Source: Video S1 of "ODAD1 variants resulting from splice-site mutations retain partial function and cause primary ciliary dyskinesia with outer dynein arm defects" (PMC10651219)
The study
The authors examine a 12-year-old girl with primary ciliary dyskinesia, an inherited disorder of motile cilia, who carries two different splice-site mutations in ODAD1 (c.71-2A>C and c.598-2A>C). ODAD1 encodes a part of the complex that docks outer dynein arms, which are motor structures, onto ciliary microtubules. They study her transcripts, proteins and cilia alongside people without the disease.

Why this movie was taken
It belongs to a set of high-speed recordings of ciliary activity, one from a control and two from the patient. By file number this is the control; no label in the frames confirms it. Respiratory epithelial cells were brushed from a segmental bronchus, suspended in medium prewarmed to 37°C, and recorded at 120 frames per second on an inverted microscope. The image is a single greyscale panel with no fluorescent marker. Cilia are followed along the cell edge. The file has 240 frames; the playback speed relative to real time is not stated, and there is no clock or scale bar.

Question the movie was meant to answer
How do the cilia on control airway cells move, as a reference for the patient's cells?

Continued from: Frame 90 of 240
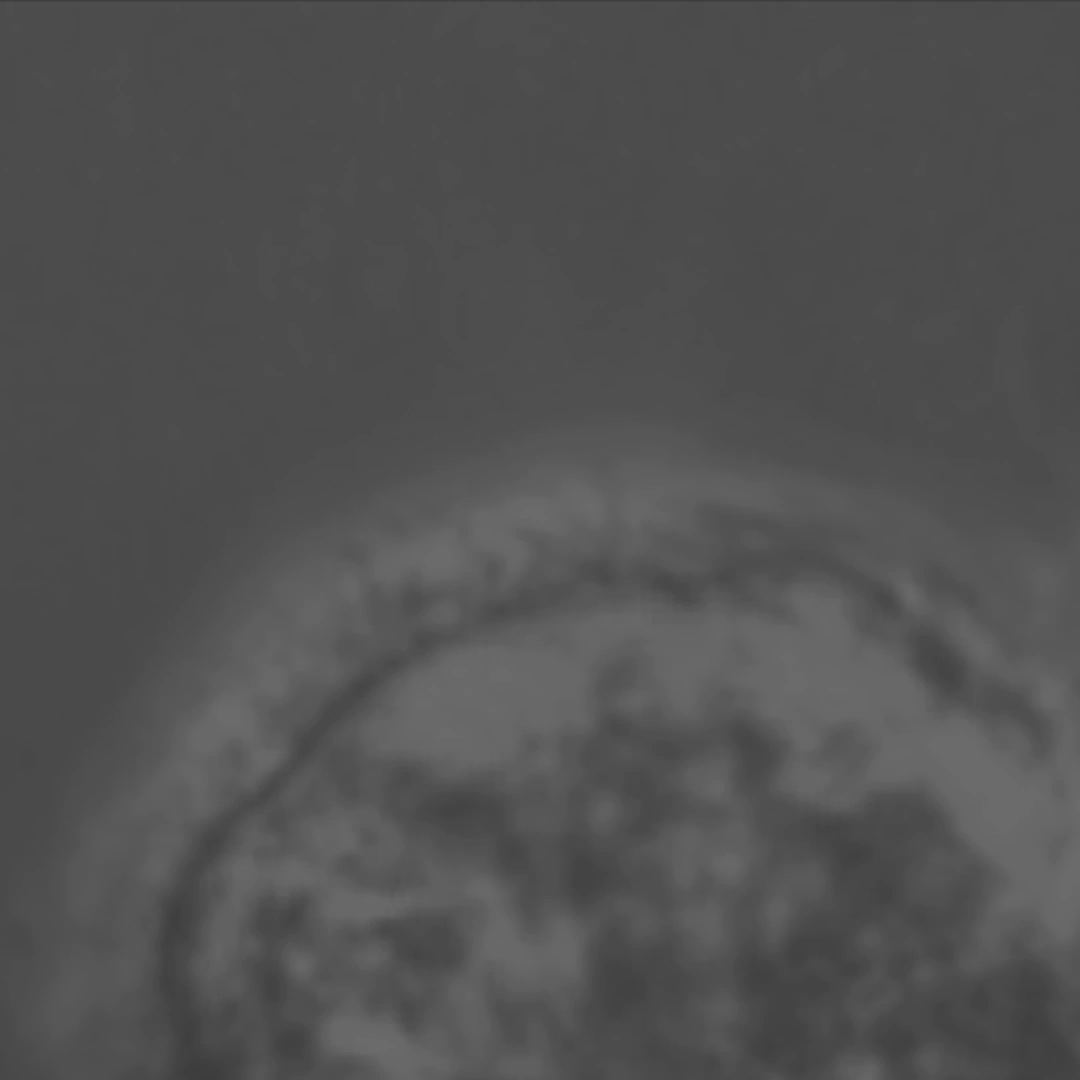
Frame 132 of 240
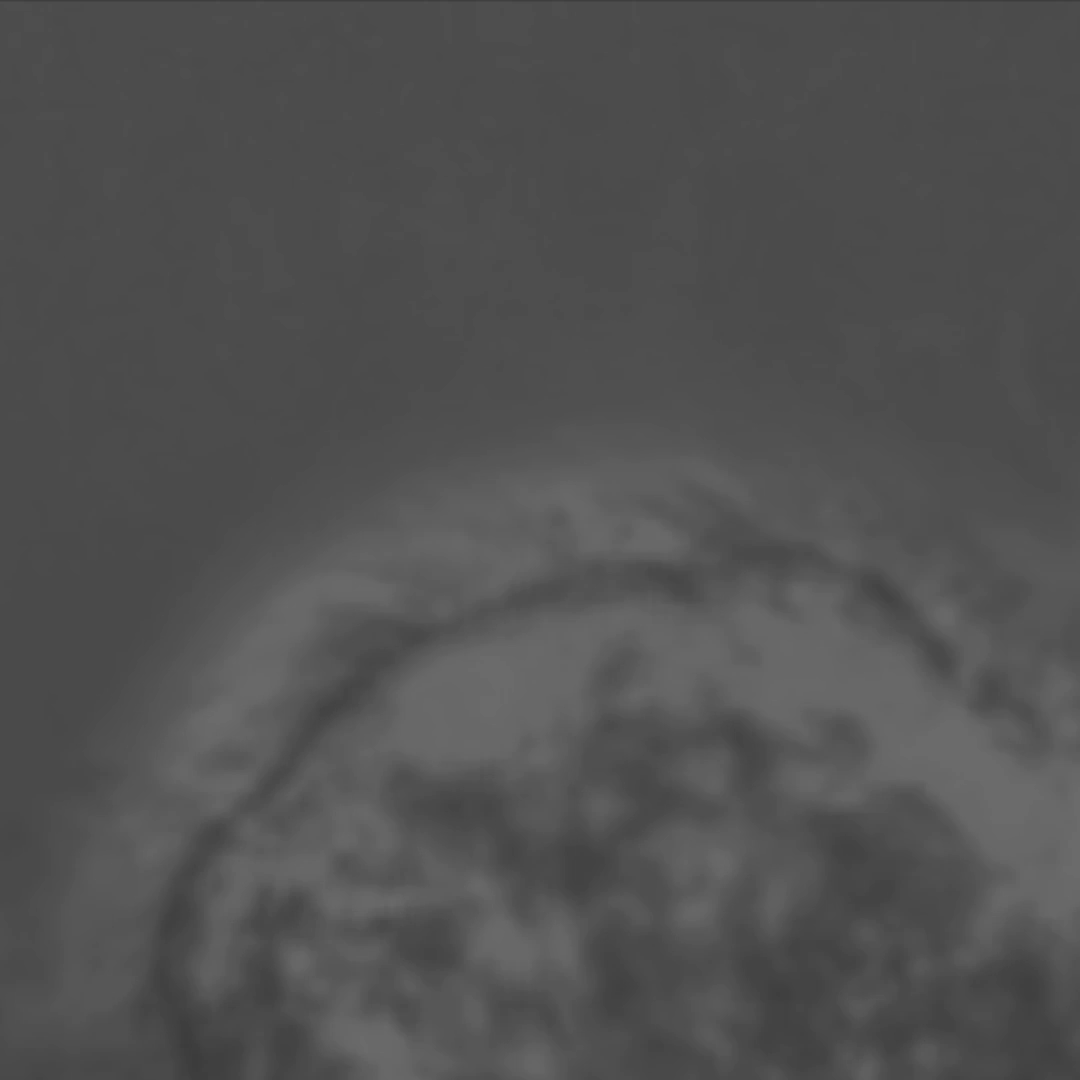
The cilia keep up their beat with no visible decline since frame 90, and the stretches of border still keep their own rates. Near-flank cilia return to their starting state after about eight frames, roughly 14–15 Hz if file frames are camera frames. Far-shoulder cilia take about ten, roughly 12 Hz, and part of the crown about twelve, roughly 10 Hz.

Crowded dark texture builds on the near flank and crown, and then long streaks bend over the far shoulder and lift clear of the border. Behind them, near-flank and crown cilia re-form shallow streaks above a thin border, and the flank darkens again. Within the near flank this is a true travelling phase: cilia closer to the crown lag those farther down, with about two to four frames needed to cross that stretch, as in a local metachronal wave. Far-shoulder cilia beat almost together. Because the flank has by now gained about three beats on the shoulder, no single wave spans the arc.

Deeper granules keep their arrangement, so the cells appear intact and stay in place. In modelling work, local metachronal timing prevents cilia from colliding and improves pumping [PMC9940908]. As a presumed control, this sets sustained beating with local phase order as the reference for the patient. The effective stroke's direction remains unsettled.

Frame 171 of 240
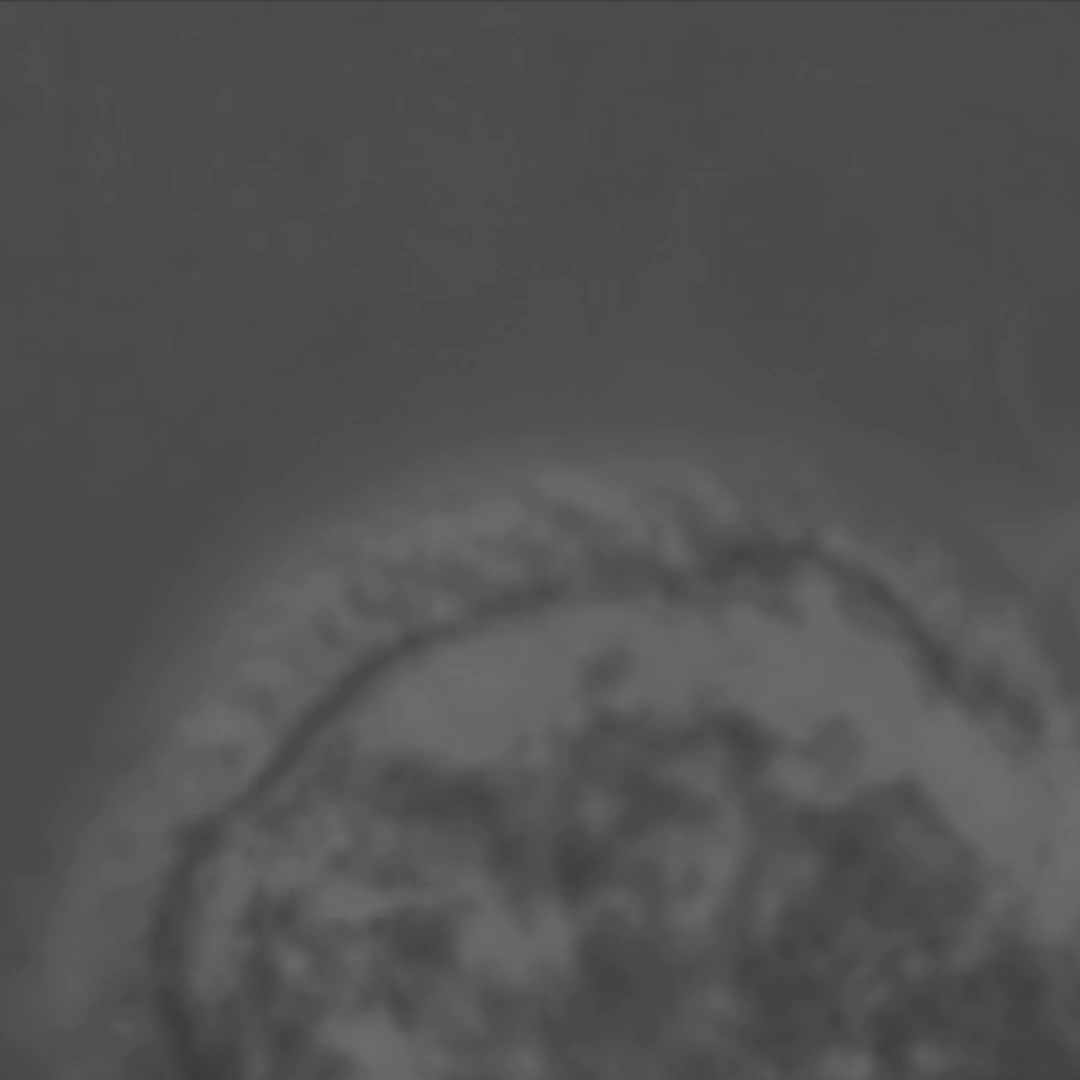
The cilia still beat at much the same pace as at frame 132, with no persistently still stretch along the visible border. Between about frames 137 and 150 the fringe seems to fade and stall, but the grain of the empty medium vanishes with it and tissue detail then returns in blocks over roughly the next fifteen frames. The recording lost its updates there, so this stretch is no evidence that the cilia paused or left focus.

Once detail returns, near-flank and crown shafts again pass from slanted streaks through shorter, steeper ones into dark crowding near the border. The crowding clears from the flank while shafts on the far shoulder break up into spots. After nine frames, slanted shafts have returned at the crown, but the flank is still mottled where it began streaked. Different beat rates in the two regions, already evident in earlier cycles, account for that mismatch; a shared wave sweeping from flank to shoulder does not.

The organelle-rich cytoplasm keeps its arrangement and is about as distinct as before, and the border stays continuous, so I see no sign of cell damage.

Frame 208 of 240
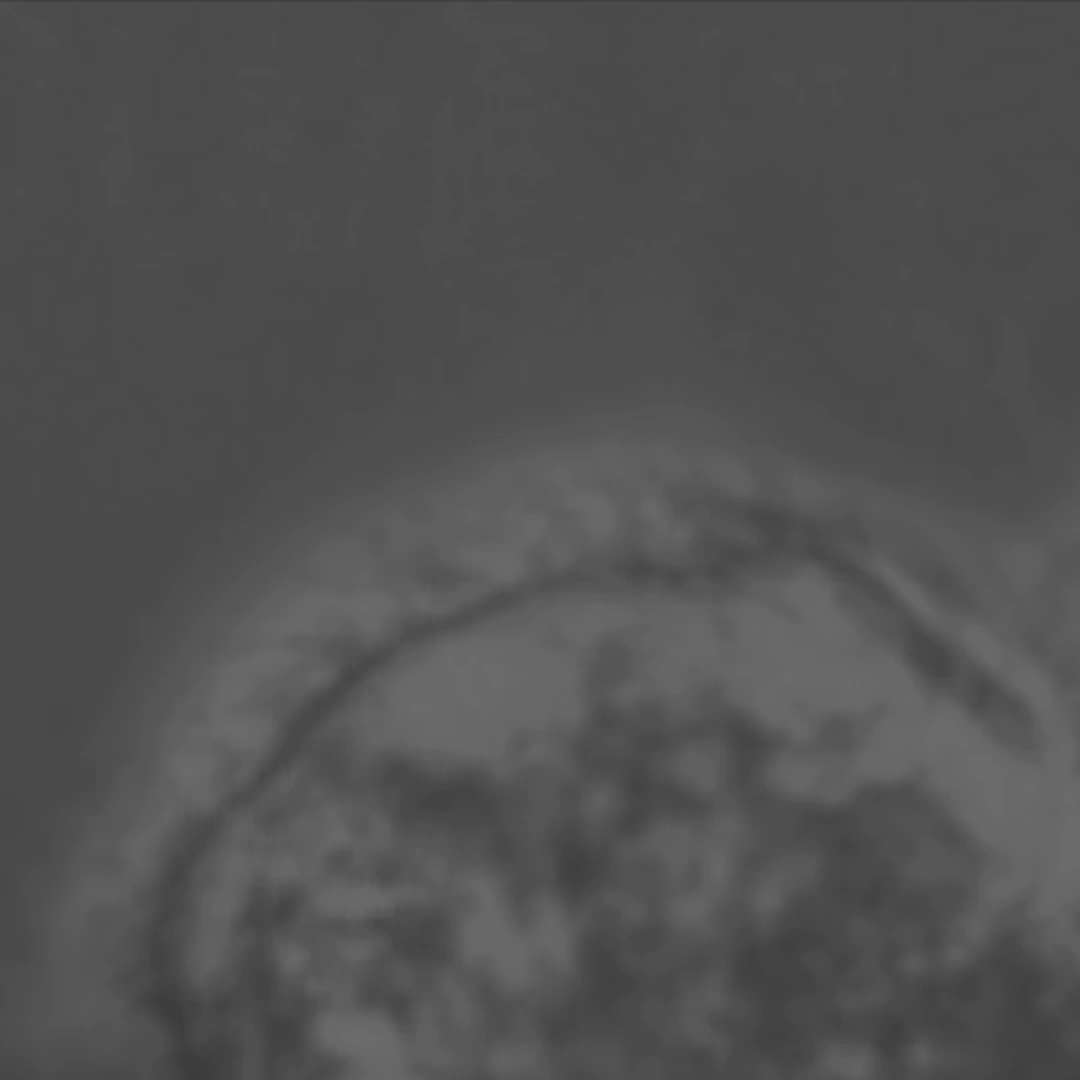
The cilia are still beating, and the tissue's state is essentially that of frame 171. Dark crowding again builds on the near flank and crown, then opens into slanted streaks, while on the far shoulder long shafts come to lie over a thin gap from the border. Nine frames earlier that shoulder band was already more broken up, as expected if shoulder cilia repeat about every ten frames, near 12 Hz if file frames are camera frames. Near-flank cilia remain faster, near 14–15 Hz, and part of the crown slower, near 10 Hz, so the regions are coordinated within themselves rather than as one sequence along the border.

The crown cilia and adjoining flank stay in a compact layer for about three frames, then reorganise into streaks within two. Low, folded shafts in recovery followed by a quicker swing toward the shoulder could explain this, but that is a guess, because overlapping cilia hide individual strokes.

The deeper granules keep their arrangement and are about as distinct as before, which gives no sign of damage.

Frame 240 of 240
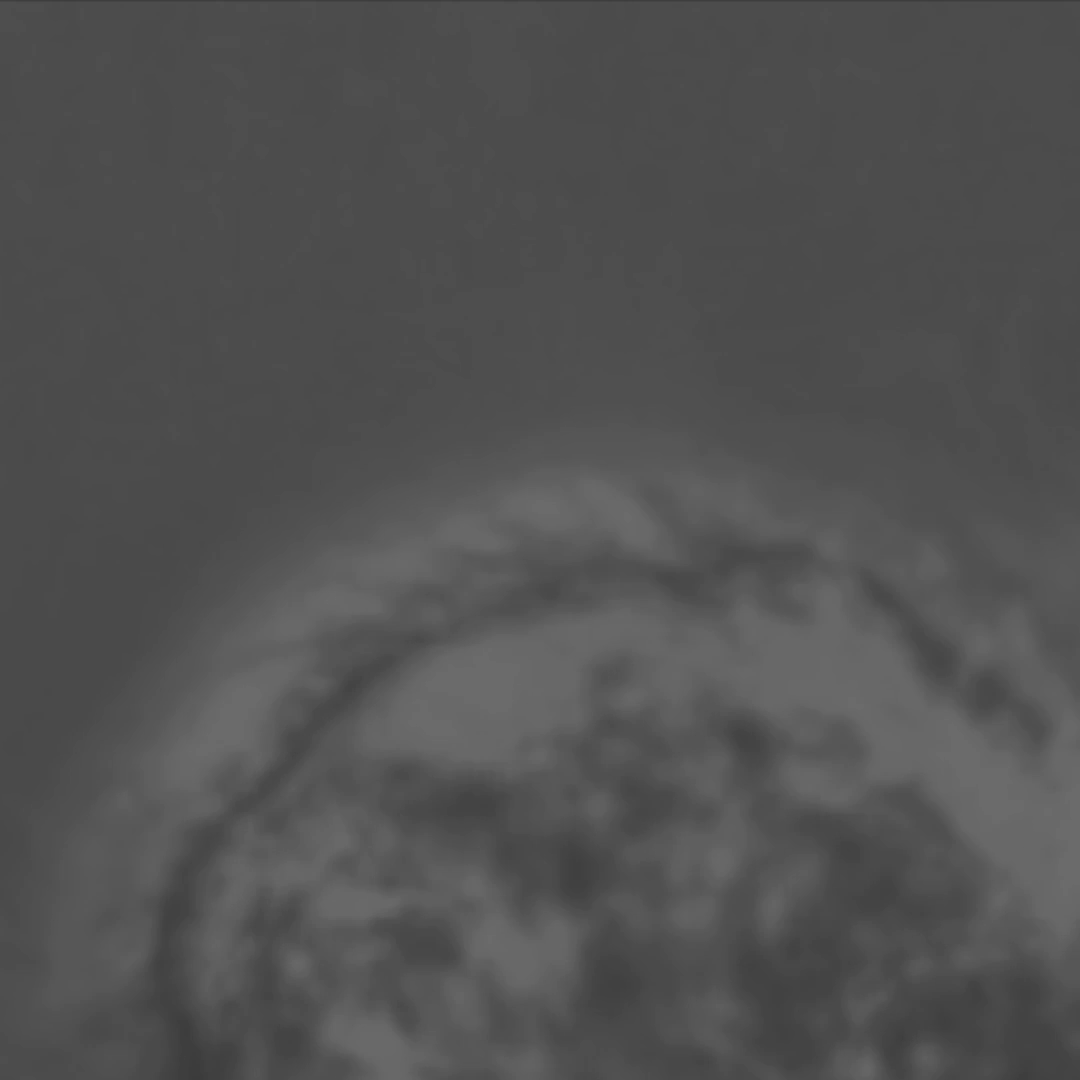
The cilia are still beating when the recording ends, with no visible fatigue or persistently still stretch. On the far shoulder, long shafts bend over, lift clear of the border and break into spots. Meanwhile, near-flank and crown cilia gather into a low, dark layer, then re-form slanted streaks over the last two frames. This again fits a low, compact phase followed by quick reorganisation, though overlap still hides the effective stroke's direction.

The regional rates have held from start to end: about 14 Hz on the near flank and 16 Hz farther down it, about 12 Hz on the far shoulder and near 10 Hz on part of the crown, if file frames are camera frames. After nine frames the shoulder is almost back to its earlier state, whereas the crown is not and matches better after about twelve. Stable, differing rates argue for cells pacing their own cilia with local coupling, rather than one metachronal wave across the tissue.

The cells stay in place with their granules similarly arranged. For this presumed control, sustained, vigorous, locally ordered beating is the reference. In other work, ODAD1 mutations left cilia mostly immotile, and a truncated form slowed them to about 6 Hz against about 16 Hz in controls [PMC8835943], so the patient's frequency and bending are the features to compare.

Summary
The cells drive a sustained, repeating ciliary beat at their apical border. Dynein motors are known to use ATP to slide axonemal doublets, and docked outer arms supply much of the power. By frames 3–5 the shafts had changed posture far more than the cells moved, which points to active bending. Shafts pass repeatedly from slanted streaks through steeper ones into crowding near the border, and on the far shoulder they bend over together, lift clear and disperse.

The border is a mosaic of rates. If file frames are camera frames, the near flank beats at about 14 Hz (16 Hz farther down it), the far shoulder at about 12 Hz and part of the crown at about 10 Hz, or roughly 20–32 beats in 2 s. These rates hold from start to end. The flank gains about three beats on the shoulder by frame 130, so the apparent flank–crown–shoulder sequence is not one phase-locked wave. Phase does travel locally, across the near flank toward the crown. The tissue rocks at about 13 Hz without appreciable drift, and its granules keep their arrangement.

From about frame 137 the picture almost stops updating, and detail returns in blocks and then gradually until about frame 165. The grain of the empty medium disappears too, so this is a recording fault. It is no evidence of ciliary quieting or focus loss, and beating is clear on both sides of it.

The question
Largely answered for rate and persistence. Cilia on these presumed control cells beat continually wherever the recording is intact, change posture widely, and keep order locally. About 10–16 Hz, differing by region, is a usable reference only if playback matches the 120 frames per second camera rate. On that same assumption, neither patient recording has its main motion in this range: in one the strongest changes are only slow drift in brightness or position near 2 Hz, and in the other the main motion is near 4 Hz. In other work, ODAD1 loss left cilia mostly immotile, and a truncated form roughly halved their rate [PMC8835943].

The movie does not resolve one cilium through a whole stroke, so beat amplitude, waveform and effective-stroke direction remain uncertain. It also cannot show ODAD1 or outer arms. The supplement lists this file as the control, but nothing in the frames confirms it.

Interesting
First, neighbouring stretches hold different, stable beat rates, with an abrupt step at the crown. They may be separate cells pacing their own cilia, some overlapping in depth. In the zebrafish nose, frequency patches limit synchrony to short range while waves still travel [PMC9940908]. Confidence is high for the differing rates, moderate for the cell-by-cell reading. Labelling single cells and mapping frequency would test it.

Second, the local phase on the near flank travels toward the crown. If the effective stroke also points that way, the wave is symplectic there. Airway waves have generally been described as antiplectic, but in excised tracheas of six animal species wave and mucus moved the same way [PMC8827335]. Confidence is good for the phase direction, low for the stroke. Faster imaging with tracer beads would show stroke and flow direction.

Third, flank and crown cilia stayed compact for about three frames, then reorganised within two (frame 208 window, with a similar sequence near frame 240). This could reflect slow recovery followed by a quick effective stroke, or just overlap. Confidence is low to moderate. Tracking sparse cilia at 500 frames per second or more would test it.

Fourth, the apical border ripples most strongly around frames 55–95, largely because the whole tissue rocks: the granules move with it by up to one-fifth of the fringe's height. Ciliary thrust is the likely cause. The border's extra movement could be crowded shafts against it or true deformation. Confidence is high for rocking, low for deformation. Tracking border and granules before and after dynein inhibition would distinguish these.

